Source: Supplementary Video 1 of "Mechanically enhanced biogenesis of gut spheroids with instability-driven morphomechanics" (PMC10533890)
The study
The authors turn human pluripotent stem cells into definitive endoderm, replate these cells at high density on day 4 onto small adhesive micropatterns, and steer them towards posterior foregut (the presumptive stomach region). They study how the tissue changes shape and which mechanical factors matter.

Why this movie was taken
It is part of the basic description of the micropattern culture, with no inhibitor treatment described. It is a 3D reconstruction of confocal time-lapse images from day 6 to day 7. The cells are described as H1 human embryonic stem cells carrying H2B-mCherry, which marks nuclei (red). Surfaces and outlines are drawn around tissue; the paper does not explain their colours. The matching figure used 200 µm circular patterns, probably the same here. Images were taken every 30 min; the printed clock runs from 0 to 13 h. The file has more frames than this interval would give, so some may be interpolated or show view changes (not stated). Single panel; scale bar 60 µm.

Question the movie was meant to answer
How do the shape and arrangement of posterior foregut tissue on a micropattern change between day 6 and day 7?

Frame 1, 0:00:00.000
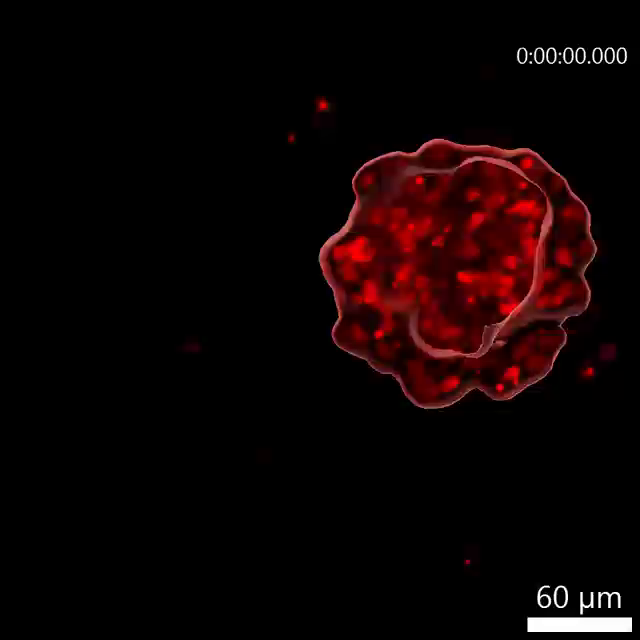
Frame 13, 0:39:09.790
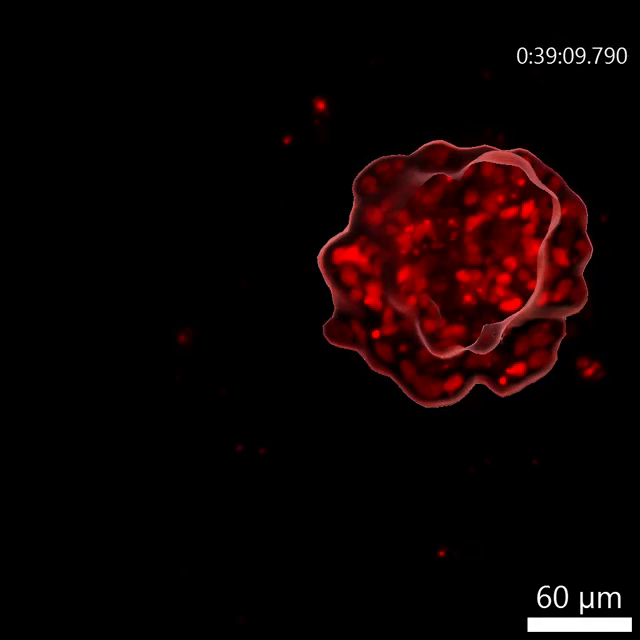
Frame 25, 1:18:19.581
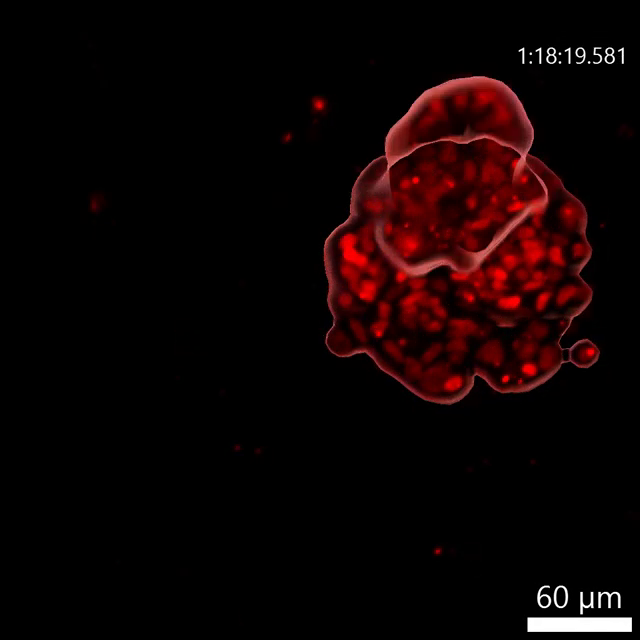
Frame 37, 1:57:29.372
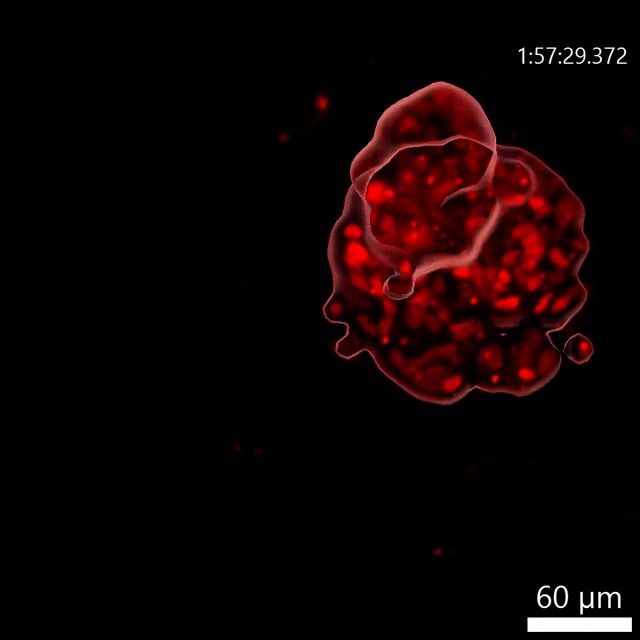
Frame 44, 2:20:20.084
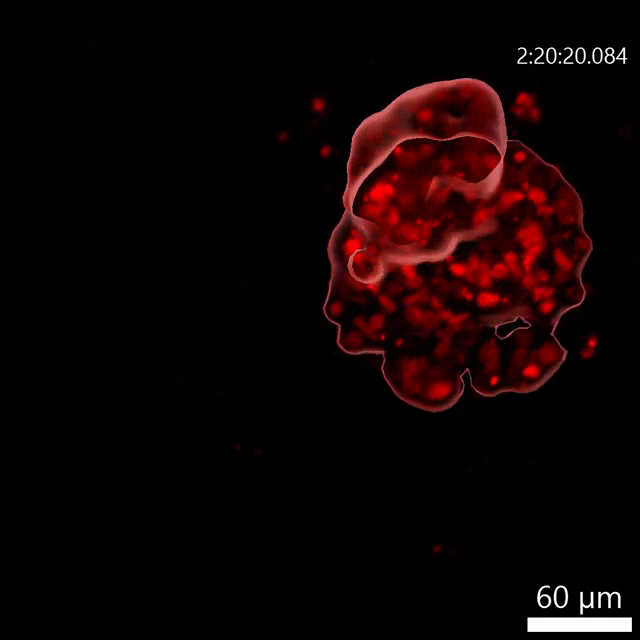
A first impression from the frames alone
A tall mass may already have existed at day 6, so the movie may record toppling and release more than mound formation. Seen: at frame 1 an inner contour of roughly 80 by 115 µm already lies over the colony, with nuclei visible inside it and no shading across it. The contour persists while the dome overhangs, disappears when the dome lengthens (about frames 89-129), returns when it tips back (frame 130 on), and is gone once the left lobe lies beside the colony. Inference: this is how a surface would look if cut where tissue leaves the top of the imaged stack. The contour would then act as a rough height gauge: present when the mass stands taller than the stack, absent when it lies down inside it. Its starting size is of the same order as the released body (about 145 by 100 µm), so the spheroid-like mass may have been largely assembled before filming and mainly changed attachment and orientation here. The notes mention the clipping idea only briefly.

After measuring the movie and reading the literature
Colony already thick when spheroid release filming began
In this one filmed colony the inner outline is probably where tall gut tissue was cut off by the top of the imaged volume, so a thick mound was likely present when filming began, but it was then reshaped into the released ball and did not simply topple over.

No side view, stack depth or second colony is available, so the height of this tissue at day 6 is inferred, not seen.

When posterior foregut tissue sheds a spheroid from a micropattern, does the movie show the mound being built, or mainly its release? The first reader proposed that an inner outline marks tall tissue cut off by the top of the imaged volume.

The outline is real. It is present from frame 1 to about 80, absent while the dome lies out sideways, returns at about 130-136, and goes once the lobe lies beside the colony. Its edge is what truncation should give: shading starts within 2-3 pixels in 15 of 18 volumes with the outline (3.5-5.5 in the other three) and over 6.5-11 pixels in 19 of 19 without it. A steep flank inside the stack is graded in 7 of 7 windows. Three results count against certainty: the thin colony rim is also fairly sharp (3.5-5 pixels), the first outline is open on the left, and centres were placed by hand. Extra red haze inside the outline suggests thicker tissue, but that gauge fails on the late spheroid.

A thick mound therefore probably existed when filming began. That a finished spheroid merely toppled is not supported. The enclosed area falls from about 7,600-9,900 to 3,300 um2 within about two hours. No overhang is visible in the first volume; one appears by frame 14. Fig. 1f, apparently the same colony rotated 180 degrees, shows a diffuse disc at 0 h and a denser mass at 2 h. What is seen is narrowing, leaning, lengthening, swinging and release, in one colony. Why it narrows or detaches is untested, and growth or focus drift may contribute.

The timing is largely the authors' own: budding on days 5-6, columns on day 6 and fission on days 6-7. Figs 1, 4-7 and Supplementary Figs 2 and 14 give no day 6 height for this colony and no word on truncation. Anyone measuring height or volume from the video should note it, along with 20-minute steps against 30 in Methods and a colony of 158 um against about 200 um in the figure.

The nearest other paper opened describes posterior foregut mounds that then bud, in monolayers (PMC7042400). Neural micropattern colonies also protrude upward (PMC10369253). The other movie is a simulation. Raw X-Z views would settle the question.

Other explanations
Probabilities overlap.
1. Real crease, neck or thin edge, nothing clipped (~18%). For: thin rim reads 3.5-5 px; contour open on the left at frame 1. Against: 15 of 18 contour volumes are sharper than any rim window, and the steep dome flank is graded in 7 of 7.
2. Surface ends where signal is lost with depth (~10%). For: stack depth not given in the passages read. Against: gradual loss should give a rounded or ragged cap (inference).
3. Focus drift moves the cut plane (~15% as contributor). For: no raw z data, not testable. Against: contour changes follow lobe shape.
4. Growth on film builds the body (~10% as main cause). For: silhouette up ~37%, summed red up ~45%. Against: overlapping or clipped tissue coming into view raises both too.
5. A complete spheroid already present topples (~15%). For: contour size is of the order of the released body (7,600-9,900 against ~10,200 um2). Against: the narrowing on film and diffuse 0 h section.

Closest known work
PMC10533890 (source, opened): budding on days 5-6, columns on day 6, release on days 6-7. Same sequence. Differs: no remark on clipping; stresses columns and pearling, where this colony sheds one large body.
PMC7042400 (opened), nearest other paper: posterior foregut endoderm condenses into 3D mounds and then buds, floating by day 6. Same order. Differs: monolayer culture; no time-lapse of release in the passages read.
PMC10369253 (opened): micropatterned hESC colonies accumulate cells centrally and protrude upward, filmed. Differs: neural/caudal fate; colonies are lifted off by treatment.
PMC11246529 (not opened; abstract): PDX1+ budding in islet spheroids.
Left as new: only the reading that the rendered surface is truncated, and the whole-body narrowing, swing and release in this one colony.

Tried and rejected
Automatic frame-1 contour area leaked through its open left side; traced by hand instead.
Red haze as thickness gauge failed on the late spheroid; kept only as weak support.
The body touching the data border at frame 240 (x = 75 px) was considered as a clipping control, but its notch cannot be read cleanly.
The thin-rim control (3.5-5 px) shows that sharpness alone does not prove clipping.
Ray centres were placed by hand with the contour state known, so the sharpness test was not blind.
Volume budgets dropped because z is unknown.

